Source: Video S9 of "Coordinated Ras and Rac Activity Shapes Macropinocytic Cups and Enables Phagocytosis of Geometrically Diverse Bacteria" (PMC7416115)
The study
The authors work on the amoeba Dictyostelium discoideum, which takes up fluid by macropinocytosis and particles by phagocytosis. They study RGBARG, a protein with RCC1, RhoGEF, BAR and RasGAP domains, by disrupting its gene and comparing the mutants with their parent strain, the axenic laboratory strain Ax2.

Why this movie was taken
It belongs to the tests of how the mutant deals with large particles; a companion movie shows Ax2 parent cells. Here the cells are RGBARG- mutants made in Ax2 (label RGBARG-), given TRITC-labelled budding yeast (red). The cells express PHCRAC-GFP (shown in white/grey), a reporter that binds the membrane lipid PIP3; unbound reporter gives a dimmer signal in the cell body. Live spinning disc confocal imaging, one panel. The printed clock runs from 0 to 210 s over 22 frames, so about 10 s per frame. A scale bar is drawn, but its length is not stated for this movie.

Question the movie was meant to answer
What happens when mutant cells meet yeast particles, and where is the PIP3 reporter over time?

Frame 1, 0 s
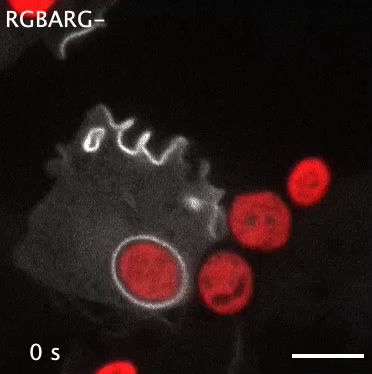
This Dictyostelium mutant feeds by wrapping plasma membrane around fluid or particles. From other work, active Ras and PI3-kinase build a PIP3 patch that forms the cup's interior, while actin pushes up a rim around its edge until the lips meet and seal. RGBARG's domains suggest it links these parts: RasGAP switching Ras off, RhoGEF activating Rho-family GTPases such as Rac to drive actin, and BAR sensing or shaping curved membrane. In other work the protein sits at the cup's rim, and Ax2-derived cells without it make more PIP3 patch and smaller macropinosomes, yet take up more large particles [PMC10806400]; a yeast, large and stiff, may suit an oversized patch.

The cell is already busy. One yeast sits within its body, ringed by PHCRAC-GFP, so the surrounding membrane still carries PIP3. That suggests recent engulfment, since PIP3 is normally lost soon after sealing, though one optical plane cannot prove the cup is closed. Along a separate stretch of the cell edge, PIP3 lines several adjoining concave cups with no yeast in them, probably macropinocytic, and a small, intensely labelled ring beside them is probably a new macropinosome or a cup cut in cross-section. Two more yeast lie close to the cell; facing one, the membrane is ruffled and weakly PIP3-positive, but no cup embraces it yet.

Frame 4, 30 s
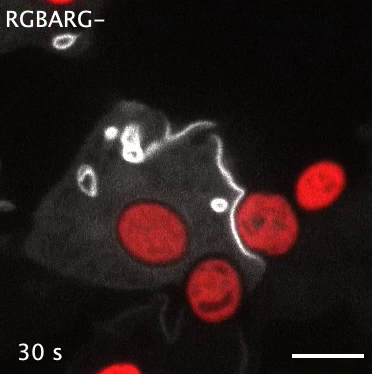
The cell is finishing one meal while starting another. PIP3 around the internalised yeast is faint by 10 s and no longer detectable by 30 s, although the yeast stays inside. This strengthens the case for a recently sealed phagosome: once cut off from new synthesis, PIP3 is probably cleared by phosphatases such as the 5-phosphatase Dd5P4.

Meanwhile, the ruffled membrane facing the next yeast becomes a strong PHCRAC-GFP patch that moulds to the particle's near side. A lobe advances between the two neighbouring yeasts, its tip lacking strong PIP3, as expected for an actin-driven lip at the patch boundary. On the other side, PIP3 continues beyond the yeast along free membrane. The patch is therefore not confined to the particle, which would fit poor control of patch size without RGBARG, though only comparison with Ax2 can show that.

Fluid uptake competes nearby: a PIP3-rich fold beside the yeast at 20 s appears as a separate small ring by 30 s, probably a pinched-off macropinosome, and the adjoining cups yield similar rings.

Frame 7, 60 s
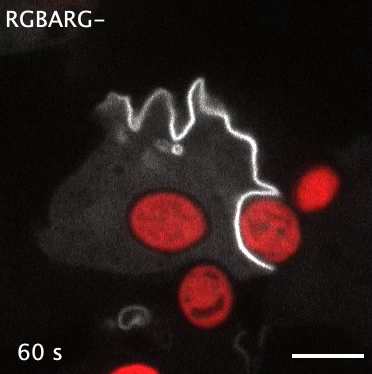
The cell is driving a phagocytic cup up around the second yeast, with PIP3 now lining about half of the particle's outline. The two lips are built differently. Beside the third yeast, PIP3 stops near the lip's tip, leaving its outer face dark, so this lip sits at the patch edge. The opposite lip is a thin fold with PIP3 on both faces, and the signal continues without a break along free membrane into deepening, ruffled macropinocytic clefts. Phagocytosis and fluid uptake thus share one PIP3 domain. Active Ras, not labelled here, probably spreads widely: the parent Ax2 already lacks the RasGAP NF1, which enlarges these patches [PMC4374526], and losing RGBARG too expands PIP3 domains further [PMC7614961]. The lip therefore lies inside the patch rather than at its boundary, though its actin probably still pushes it forward.

PIP3 removal from internal vesicles works: the small macropinosome beside the yeast is bright at 40 s and undetectable by 60 s, and most of the others dim too. The wide surface patch therefore does not come from a general failure to clear PIP3.

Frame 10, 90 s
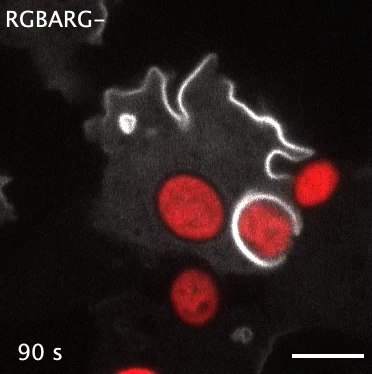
The cell has almost enclosed the second yeast: PIP3 now lines most of the particle, leaving a gap only on the far side. Most of the advance comes from the lip that had PIP3 on both faces, which sweeps over the yeast while the opposite lip gains little.

That lip's outer face loses signal near its tip by 80 s. By 90 s a PIP3-poor stretch separates the phagocytic cup from the free-membrane patch. The mutant can therefore still split one broad domain and set a boundary late, probably through other RasGAPs or local phosphatase activity.

The remaining patch stays active. Its fold reaches toward the small neighbouring yeast, with a narrow PIP3-lined hollow opening beside it, either an early phagocytic cup or fluid uptake. Elsewhere the leftmost cleft is lost as an intensely labelled vesicle appears there, probably a new macropinosome. The cell's rear retracts as the body shifts toward these cups.

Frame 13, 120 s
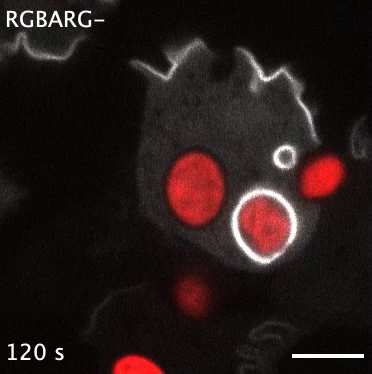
The cell completes its second yeast meal: by 100 s PIP3 encircles the particle, and PIP3-poor cytoplasm now lies beyond it on the side that was last open. The lips have therefore met in this plane, about 90 s after PIP3 first lined the membrane facing the particle, and have probably sealed. Loss of RGBARG does not prevent engulfment of a large particle here. The new phagosome still carries strong PIP3 at 120 s, so clearance has not visibly begun, although signal near the display's maximum could hide an early fall; the lipid made in the cup probably outlasts closure until phosphatases take over.

The hollow beside the small yeast closes by 100 s into a PIP3-rich ring without the particle, which settles its identity as probable fluid uptake. The yeast remains outside, with the free-membrane patch ending beside it. On the particle's far side, the dim body of a weakly expressing neighbour lies close, and a faint PIP3 fold and loop appear near it by 110-120 s. Elsewhere in the feeding cell, the older macropinosome fades by 110 s, and the deep cleft yields a loop that also disappears. Two PIP3-lined ruffled regions persist at the front, separated by a PIP3-poor gap, while the rear keeps retracting.

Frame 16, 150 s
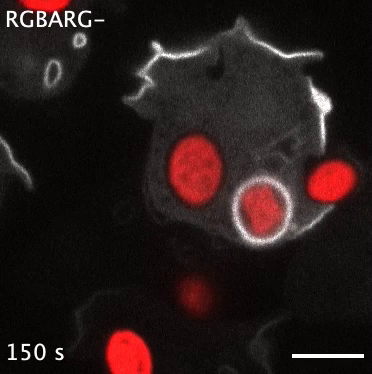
The cell is now stripping PIP3 from its new vesicles while fresh PIP3 appears at the surface. The macropinosome beside the small yeast is strongly labelled at 130 s, dims by 140 s and leaves only faint, angular membrane outlines by 150 s. The yeast phagosome, which closed at about the same time, fades more slowly and still has a clear PIP3 ring at 150 s. Clearance has therefore begun there, perhaps slower because the phagosome has more membrane to process.

A new PIP3 patch forms on the far flank of the small yeast by 150 s, so this cell's signal now borders it on both sides, yet its membrane facing the particle stays PIP3-poor. That fits activation not centred on the particle, though a cup may still develop. On the yeast's outer side, where the weakly expressing neighbour lies, a first faint membrane arc appears by 150 s.

At the front, the two ruffled lobes meet over the PIP3-poor notch, leaving an unlabelled hollow that may still open outside this plane. Another mutant closes a broad PIP3-lined cup into a large vesicle by 140 s, probably a macropinosome.

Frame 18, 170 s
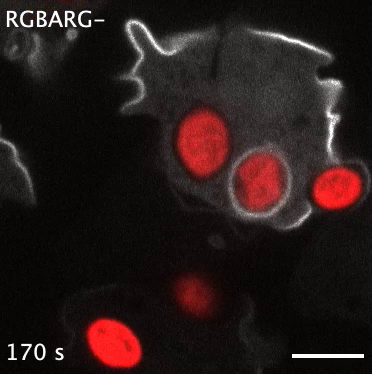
The cell is clearing PIP3 from its new phagosome while it moves on and keeps its front active. The reporter ring dims evenly through 160 and 170 s but remains detectable about 70 s after closure, longer than on the small macropinosomes. At 160 s the phagosome's inward side is drawn to a blunt point that relaxes by 170 s, perhaps cytoskeletal pulling or membrane exchange. Near the stripped macropinosome's last position, a round, reporter-free vacuole at 160 s is probably that compartment, now without PIP3.

A second cell probably starts to take the small yeast. A thin, weakly labelled fold arches over its outer side, standing off the particle at 160 s and lying closer by 170 s. It touches the feeding cell's strong patch but is far dimmer, and the weakly expressing neighbour's cytoplasm lies on that side, so it is probably the neighbour's phagocytic lip; a thin sleeve from the feeding cell is less likely. The feeding cell's own PIP3-rich edge on the opposite flank slides beneath the yeast, then rounds back without holding it.

At the front, a PIP3-lined finger lengthens beside shallow cups. The notch narrows to a slit, with no sealed macropinosome visible.

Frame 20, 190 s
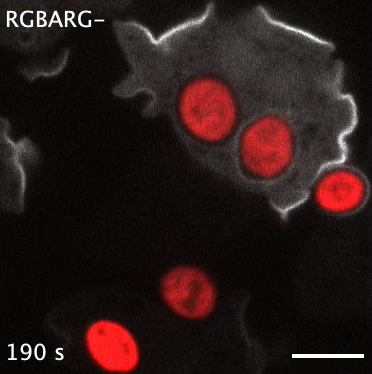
Two cells now press on the small yeast. The feeding cell directs PIP3 toward it: membrane facing the near flank, PIP3-poor at 150 s, is weakly labelled by 180 s and strongly lined by 190 s, continuous with the ruffled free-membrane patch. Meanwhile the dim outer fold has closed onto the particle and follows its curve along the outer side and underside. The cytoplasm just beyond this rim is as dim as the weakly expressing neighbour's body, and the rim stands several-fold above it, as expected of a PIP3-lined cup in a cell with little reporter. The neighbour is therefore probably engulfing the yeast from its outer side while the feeding cell's patch meets its near side. Part of the near side remains PIP3-poor beside the pointed lower lobe, so enclosure is not established.

PIP3 on the second phagosome thins to a trace by 190 s, about 90 s after apparent closure; small bright spots at 180 s could be membrane buds or folds.

At the feeding cell's front, the finger's outer side and adjoining shallow cups lose PIP3 without visibly forming vesicles. The mutant can therefore extinguish surface PIP3 without sealing a cup. The slit disappears by 180 s with no vesicle seen, and PIP3-poor membrane advances there between two labelled patches.

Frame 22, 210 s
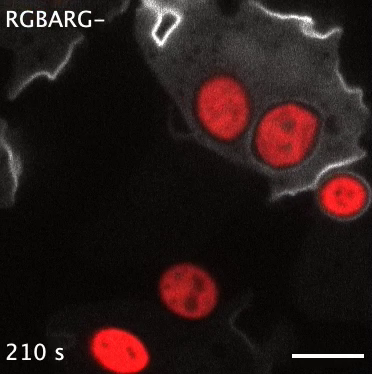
The feeding cell closes another fluid cup while a neighbour appears to take the small yeast. At the front, the PIP3-lined cup folds inward by 200 s and becomes an angular, intensely labelled ring around unlabelled fluid by 210 s, probably a new macropinosome, though its connection to the surface may persist outside this plane. The rear-side lobes retract as the body keeps advancing.

At the small yeast, a faint rim now follows almost the whole outline, including the side between particle and feeding cell. The feeding cell's PIP3 forms one separate strip outside this rim, continuing onto free membrane on both sides and diverging from the yeast above it. With the neighbour's dim cytoplasm beyond the rim, the simplest reading is that the neighbour's cup has spread from the outer side around to the near side within about 60 s, and the feeding cell is left pressing a patch against an already wrapped particle. A thin sleeve from the feeding cell is less likely, and sealing cannot be shown in one plane.

The flank ruffle above loses most of its PIP3, while the second phagosome keeps only a trace. The feeding cell has thus engulfed a yeast and cleared most of its PIP3, but its patches often extend beyond the particle.

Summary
The mutant feeds by making PIP3-rich membrane patches, shaping them into cups and sealing them. Actin, not labelled here, probably drives the rims. At 0 s one yeast already sits inside a PIP3 ring, which is gone by 30 s, while from 10 s a new patch forms against a second yeast. By 60 s PIP3 lines about half of that particle and continues along free membrane into macropinocytic clefts. A PIP3-poor stretch separates cup from patch by 90 s, and the cup appears closed by 100 s. The phagosome's ring is strong at 120 s, dim at 170 s and a trace at 190–210 s, probably as phosphatases remove the lipid. Small macropinosomes lose theirs within roughly 20–50 s. Meanwhile the cell migrates, keeps ruffling and folds in another probable macropinosome by 210 s. At a small yeast this cell lays a PIP3 strip along the near face, but a weakly expressing neighbour probably engulfs the particle: its faint rim starts on the outer side at 150 s and follows almost the whole outline by 210 s.

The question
The movie answers partly. When this mutant meets large yeast it can engulf them: the 10–100 s frames show a cup forming and closing around one, and both internal yeasts are kept to the end. PIP3 lines the cup but extends onto free membrane (60 s), persists on the new phagosome (120–170 s) and then fades (190–210 s). Outcomes vary: a third yeast beside the cell gets no PIP3 cup and is left behind by 120 s. The one Ax2 cell in the companion movie takes about as long, roughly 100 s from first PIP3 to a closed ring, but its cup patch is separate from its front ruffle from about 40 s, and it releases its yeast at 310–320 s, long after the PIP3 has gone. This fits other work in which RGBARG loss widens PIP3 patches yet raises uptake of large particles [PMC10806400], on a parent whose patches are already enlarged by loss of the RasGAP NF1 [PMC4374526]. One cell per strain in one optical plane cannot give success rates or prove sealing; counts are needed.

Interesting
1. The yeast phagosome keeps PIP3 for about 90 s after apparent closure, longer than small macropinosomes. The Ax2 yeast phagosome also fades slowly, over about 60 s, so slow loss may come with large phagosomes rather than with the mutation. Clearance may depend on vesicle size or on phosphatase delivery. The difference is clear here, but its cause is uncertain. Measure PHCRAC-GFP loss against diameter in 3D in both strains, with labelled Dd5P4 and in Dd5P4 mutants.

2. At 60 s one lip carries PIP3 on both faces, and it then makes most of the advance. Rim growth may not need a PIP3 boundary at its tip. Moderately sure; a tilted fold could mislead. Image a PIP3 reporter, active Ras and actin together in 3D.

3. Two cells meet over the small yeast. By 210 s a faint rim encircles it, separate from the strong PIP3 strip, and the cytoplasm outside the rim is as dim as the neighbour's. The neighbour has probably wrapped it, while the first cell still makes PIP3 against the wrapped particle. Fairly confident; a thin sleeve from the first cell is the alternative. Mix cells carrying differently coloured membrane markers and image in 3D.

